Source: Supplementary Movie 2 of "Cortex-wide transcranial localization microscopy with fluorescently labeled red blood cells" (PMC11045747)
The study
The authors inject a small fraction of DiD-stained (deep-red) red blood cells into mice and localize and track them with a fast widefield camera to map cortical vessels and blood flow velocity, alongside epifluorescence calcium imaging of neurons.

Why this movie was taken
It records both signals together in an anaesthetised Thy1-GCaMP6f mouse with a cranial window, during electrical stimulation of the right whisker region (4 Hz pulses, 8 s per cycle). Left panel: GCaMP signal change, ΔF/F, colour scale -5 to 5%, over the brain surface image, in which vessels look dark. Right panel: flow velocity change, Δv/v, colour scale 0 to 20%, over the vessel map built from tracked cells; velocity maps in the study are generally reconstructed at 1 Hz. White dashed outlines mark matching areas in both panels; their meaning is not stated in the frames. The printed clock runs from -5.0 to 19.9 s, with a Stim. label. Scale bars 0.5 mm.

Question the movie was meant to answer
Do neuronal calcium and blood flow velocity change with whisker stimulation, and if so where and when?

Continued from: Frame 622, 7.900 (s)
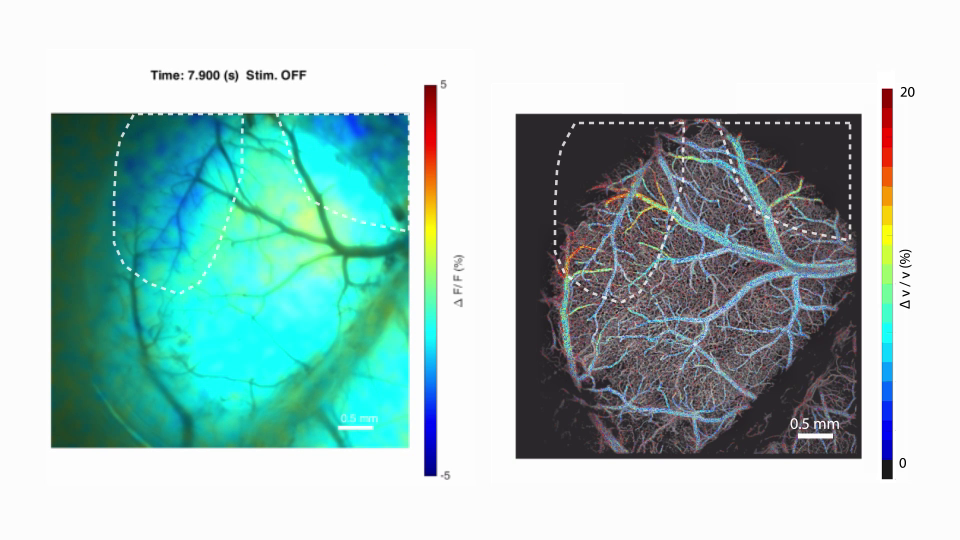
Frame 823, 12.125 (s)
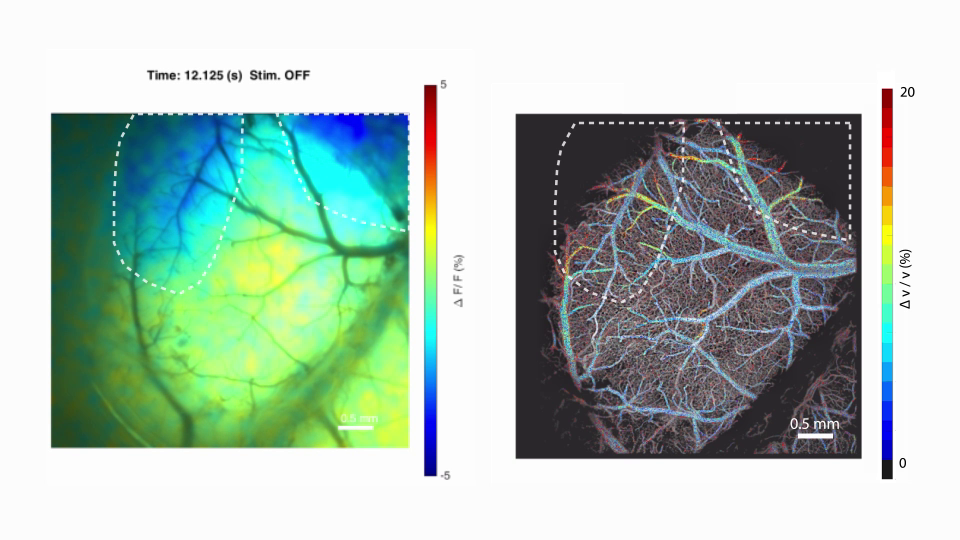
Neuronal bursts stop with the last pulse, but the vessels stay in their responding state and do not simply relax. In the responding branches Δv/v eases from about 14% to 10-11% by 9-10 s, then climbs again to about 13% by 12 s, with no whisker input to drive it. The easing and return are clearest near the smaller area and between the areas, while branches at the outer edge of the larger area stay near 15% throughout. Most trunks remain near 5-7%. Arteriolar muscle may have begun to regain tone and then dilated again, perhaps through slow spontaneous vasomotion, although changes in which cells were sampled could contribute.

GCaMP6f signal in both areas sinks to its lowest, about 3% below baseline on average, at 8.250 s, then recovers to about 1.5-2% below at 10-12 s. The surrounding lower and central cortex stays near baseline, with spontaneous swings to about 1% above. The dip covers the same territory that burst during stimulation and partly follows vessels there. That fits extra blood absorbing light, a known contaminant of wide-field fluorescence [PMC5003860], although post-stimulus neuronal suppression could add to it.

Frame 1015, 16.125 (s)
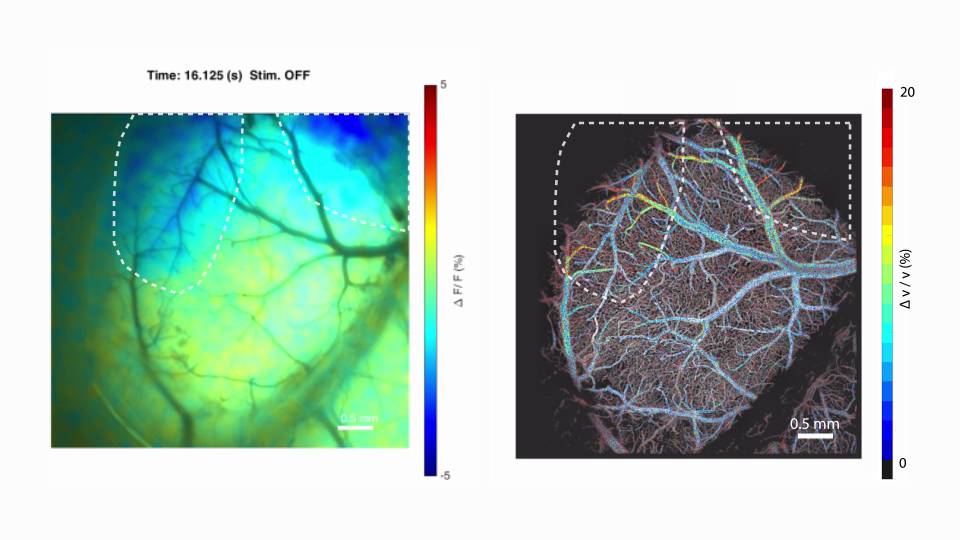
Large spontaneous swings now sweep the cortex, and flow in the responding vessels peaks a second time, with no whisker input. GCaMP6f signal rises broadly near 12.8, 13.5, 14.3, 15.0 and 15.6 s, the first two reaching about 1.5-2% above baseline in the central and lower cortex, then sinks below baseline around 15.9-16.0 s and starts to rebound by 16.125 s. The intervals of about 0.7 s match the resting rhythm, so slow waves remain likely and breathing possible. Both outlined areas swing with their surroundings by up to about 2%, from roughly 3% to 0.5-1% below baseline. If this rhythm is neuronal, their neurons are not silent; the whole signal is shifted downward. That favours lingering extra blood or baseline drift over complete suppression.

Red cells in the responding branches run about 14% faster at 13-14 s, as fast as during stimulation, and still about 12% faster at 16 s. Most trunks stay near 5-7%, so a brain-wide rise in pressure explains this poorly. Arterioles may be oscillating slowly after the stimulus or responding to the spontaneous activity, but smoothing or averaging in the velocity estimate could shape the second peak too.

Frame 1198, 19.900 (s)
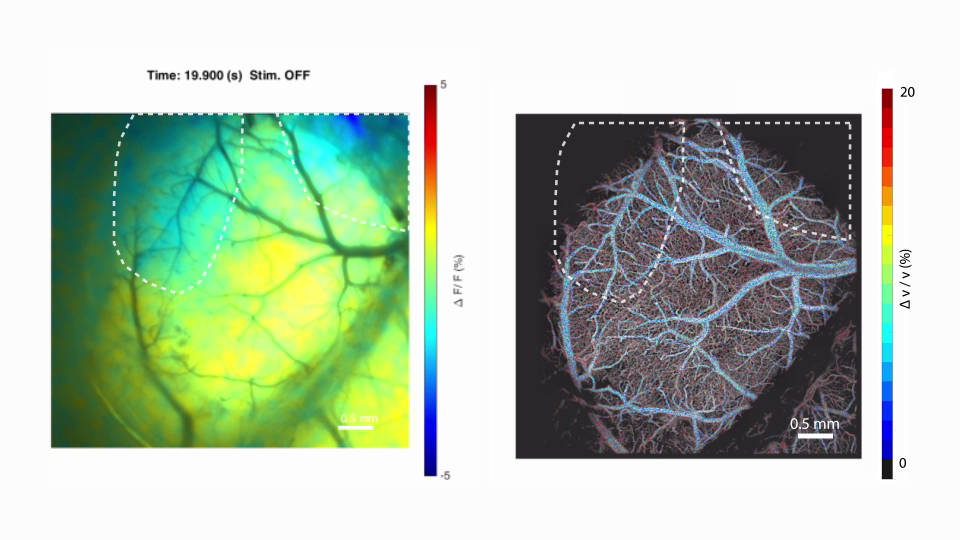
The responding vessels finally return to their pre-stimulus state. Their Δv/v falls from about 12% at 16 s to 11% in the 17 s map, 8% at 18 s and 5-6% at 19 s, close to the -1 s map, while most trunks settle near 5%. Arteriolar muscle has probably regained tone, ending the flow response some 9-11 s after the last pulse, within the blur of a slow velocity estimate.

GCaMP6f signal still averages about 2-2.5% below baseline in both areas at 19.650 s, and up to 4% below in parts, although flow there has normalised. Over the last two seconds it averages 1-2% below. Lingering fast flow therefore cannot alone explain the dip; slower-draining blood volume, neuronal suppression or baseline drift remain possible.

A spontaneous swing then sweeps upward: the lower cortex rises first by 19.750 s, central cortex joins by 19.825 s at about 1% above baseline in places, and the cortex between the outlines follows as the lower cortex fades. This order fits a slow wave of pyramidal firing. Both areas lift too but stay below their surroundings.

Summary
In this cortex, pyramidal neurons and vessels share the work of activity: firing raises calcium, and the vessels then deliver more blood. From -5 to 0 s, without whisker input, GCaMP6f signal swung across the whole window, by up to about 2%, partly in a rhythm of about 0.7 s that fits slow waves but could include breathing. Red cell velocity stayed near 4%, with a small, mostly general rise in the map labelled -1 s.

Whisker pulses ran at 4 Hz from 0 to 7.75 s. Calcium rose within 25 ms of each pulse in the larger outlined area, ahead of the smaller one, and peaked in both by about 75 ms. This fits barrel cortex exciting a connected area. Strong and weak bursts alternated from the third pulse, and all bursts shrank through the train. Red cells sped up to about 13-14% in branches in and beside both areas while most trunks stayed near 5-7%. Active neurons and astrocytes probably relaxed arterioles; diameter was not shown here and some branches may be veins.

After the last pulse, bursts stopped at once. Branch flow eased to 10-11% at 9-10 s, peaked again near 14% at 13-14 s, and returned to its pre-stimulus level by the 19 s map. GCaMP6f signal stayed below baseline in both areas.

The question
Yes, both change, and in overlapping places: calcium in the two outlined areas, velocity in branches in and beside them. Compare -0.625 s with 0.075 s for calcium onset, -2 s with 2 s for flow onset, and 16.125 s with 19.900 s for vascular recovery. Calcium follows individual pulses. Branch Δv/v climbs over seconds, about 7% in the 0 s map, 10% at 1 s and 13% at 2 s, and outlasts stimulation by about 9-11 s.

The movie answers clearly whether and where, but only partly when. Branches already stand out in the map labelled 0 s, so maps rebuilt once per second probably also pool cells over time and cannot give a precise delay. One animal, with no unstimulated control, also cannot prove that the neuronal response caused the flow change.

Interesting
1. GCaMP6f signal still averages 1-2% below baseline in both areas some 10-12 s after stimulation, even once flow normalises, and the dip fills the same territory that burst. It could mean slowly draining blood volume, neuronal suppression or baseline drift. The areas still swing with the spontaneous rhythm, which argues against complete silence if that rhythm is neuronal. I am confident of the dip, not its cause. Test with reflectance-based haemoglobin correction, electrodes and longer recordings.

2. Stronger calcium bursts fall on alternate pulses in both areas, from the third pulse to the end of the train. Inhibition or depressed thalamocortical synapses may leave neurons incompletely recovered after 250 ms; barrel neurons adapt strongly to 4 Hz input in anaesthetised mice [PMC6449164]. Confidence in the pattern is high in this recording, in the mechanism low. Test by varying frequency and recording spikes in cortex and thalamus.

3. Branch flow rises a second time at 13-14 s, without stimulation. In the paper's companion hindpaw movie, averaged velocity peaked once, at about 6-9 s, and was well past its peak by 13 s. Slow vasomotion, a response to the large spontaneous swings at 12.8-15 s, or sparse sampling could explain it. Confidence in the rise is moderate, in its cause low. Test with more trials, unstimulated recordings, and diameter measured in identified arteries and veins.

